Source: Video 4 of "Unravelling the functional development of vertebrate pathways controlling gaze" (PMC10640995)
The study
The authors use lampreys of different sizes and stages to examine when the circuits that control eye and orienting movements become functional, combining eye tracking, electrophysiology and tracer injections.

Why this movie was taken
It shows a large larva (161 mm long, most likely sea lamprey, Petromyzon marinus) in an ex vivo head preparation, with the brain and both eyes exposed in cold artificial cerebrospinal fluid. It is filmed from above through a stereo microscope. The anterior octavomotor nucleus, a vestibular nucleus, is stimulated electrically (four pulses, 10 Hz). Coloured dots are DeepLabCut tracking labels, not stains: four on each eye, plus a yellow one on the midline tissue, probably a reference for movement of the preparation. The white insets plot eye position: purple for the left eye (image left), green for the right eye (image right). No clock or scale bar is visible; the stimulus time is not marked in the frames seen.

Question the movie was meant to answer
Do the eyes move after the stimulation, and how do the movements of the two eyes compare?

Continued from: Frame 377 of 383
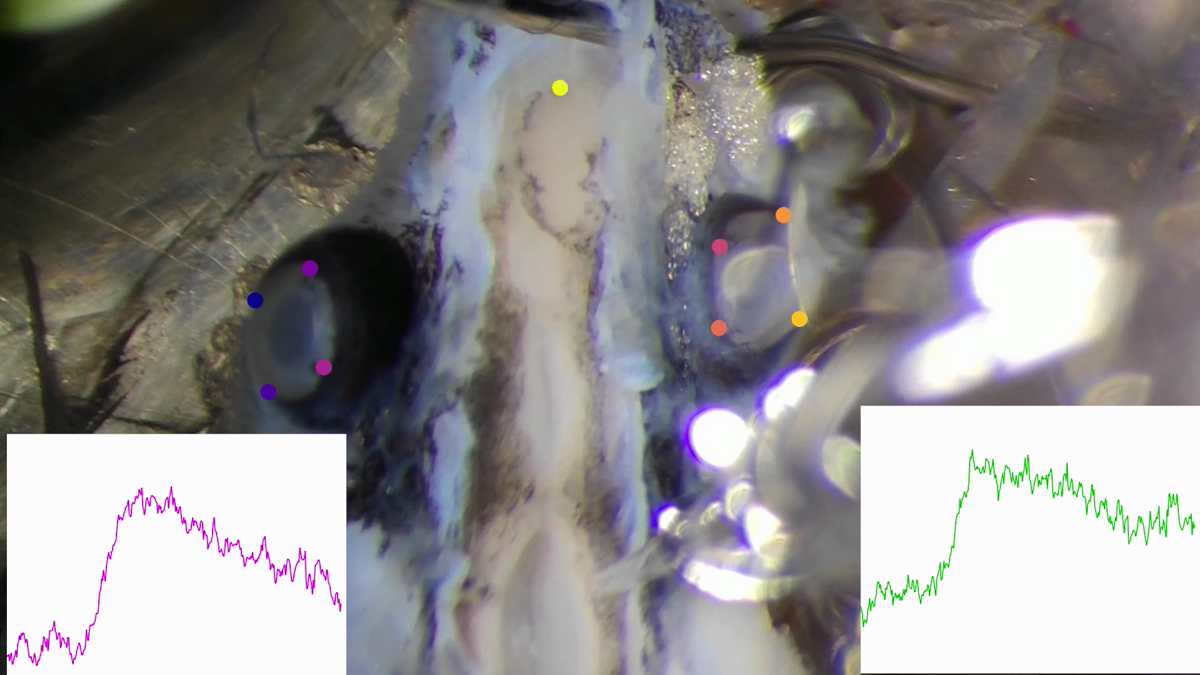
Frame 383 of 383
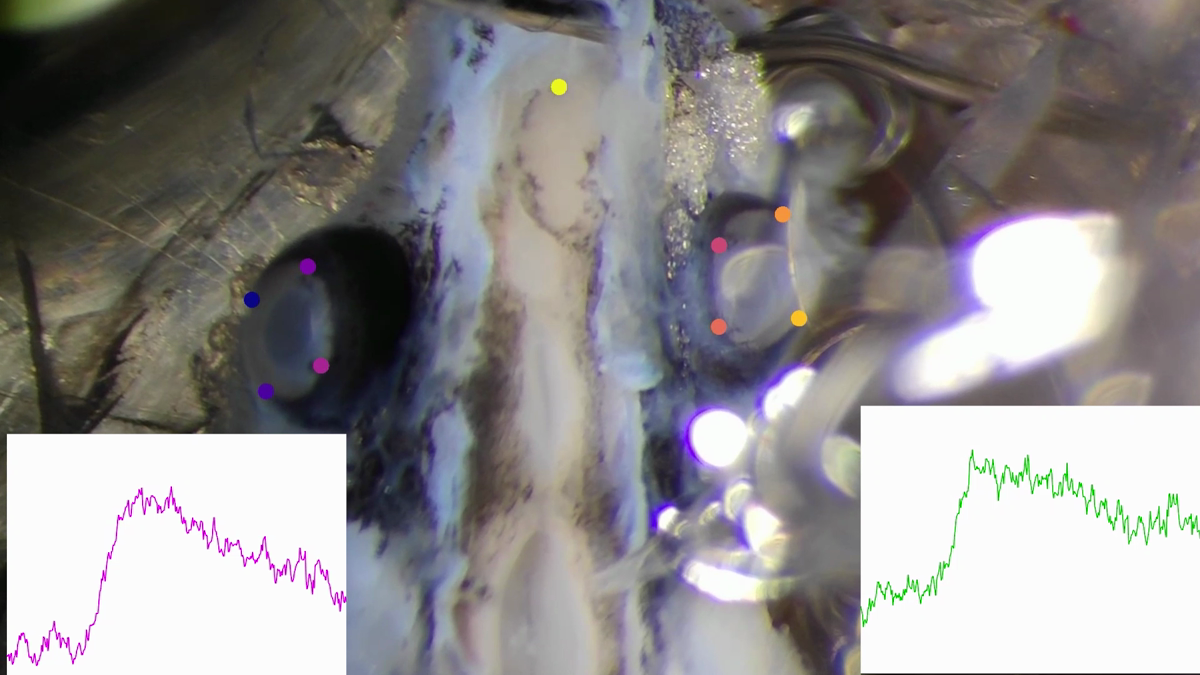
The system hardly changes in these last frames: neither eye receives a visible new command, and both are still off their resting position when the movie stops. The trace beside the left eye flickers with little net change, at about two thirds of its rise lost, and the one beside the right eye, which also follows the left eye, stays near half. All the left-eye labels shift slightly away from the midline, a little more than the midline label does, but they keep their arrangement, so this is a small sideways creep at most rather than a clear rotation.

The recovery is therefore incomplete and still unequal: the left eye keeps about a third of its evoked narrowing, the right eye about three fifths of its widening. Residual muscle tension, continued motoneuron firing or weak orbital recoil could each hold the eyes there, and the movie cannot separate them. The answer to the question is that both larval eyes moved nearly together, rolled in opposite senses and returned slowly. Whether their unequal recovery comes from vestibular drive or from the orbits would need muscle or nerve recordings.

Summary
In this larva's exposed head, vestibular neurons of the octavomotor nuclei can probably drive motoneurons, whose extraocular muscles turn the eyes. Electrical stimulation bypasses the labyrinth and tests that route directly. Only frame numbers are available for timing.

Both eyes rest until about frame 90, shifting only with the preparation. Both then turn while the brain stays nearly still, pass half of their travel near frame 110 and peak near frame 150. Each swings caudally by about a tenth of its length. At the same time the left eye's exposed face narrows by about a fifth and the right eye's widens by about an eighth, as if the left eye rolled down and the right eye up. The muscles are very probably contracting, although neither they nor the motoneurons are recorded.

The return is slow. By frame 231 the right eye has lost about two fifths of its caudal swing, the left about a quarter. The return pauses around frames 317 to 337, and the left eye's roll later recovers further. At frame 383 the left eye keeps about a third of its narrowing and the right about three fifths of its widening. Fading motoneuron drive, slow relaxation of cold muscle and weak orbital recoil could all contribute.

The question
Partly answered. Both eyes move, and they start and peak nearly together. They share a caudal swing but roll in opposite senses, the paired pattern that would compensate a head roll. The right eye's caudal swing returns earlier; the left eye's roll returns further.

The plotted traces do not show this comparison. The trace beside the left eye follows that eye's caudal-lateral label, but the trace beside the right eye follows the caudal-medial label of the same left eye, through its fine fluctuations, and not the right eye's labels. The comparison here therefore rests on the labels themselves.

The plots have no scale and the stimulus is unmarked, so angles and latency are unknown, and the link to the stimulus rests on the experiment's design. Current spread to motor nuclei or nerves is not excluded. Late in the movie the tissue shifts unevenly, so caudal position is less certain than the width of each eye's face.

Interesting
1. *Opposite roll with a shared caudal swing.* In adult lampreys the dorsal rectus is active during downward roll, the anterior octavomotor nucleus projects mainly to the opposite oculomotor nucleus, and stimulating it moves the eyes [PMC9365791]. The larval response may use the same roll circuit, with a pitch or other component added. Confidence is high for the opposite changes in width and moderate for roll, because one camera view hides torsion. Film from both sides, and record from nerves to individual muscles while moving the electrode to the other nucleus.

2. *A smooth rise and a long hold.* No four separate twitches appear, whereas an eye in another movie of this study (Video 2) shows four distinct peaks. Contractions may fuse in the larva, or vestibular activity may outlast the pulses. The shape is clear, the cause is not, and the protocols may differ. Compare one pulse with four, synchronise video to stimulus, record motor nerves, and block synaptic transmission centrally.

3. *The two parts of the movement recover separately.* The right eye loses its caudal swing early but keeps its roll, while the left eye loses both more evenly. This could reflect muscles that lose drive at different times, or differences between dissected orbits. Confidence is moderate for the difference and low for a neural cause, given one trial. Repeat trials, and stimulate the motor nerves directly.

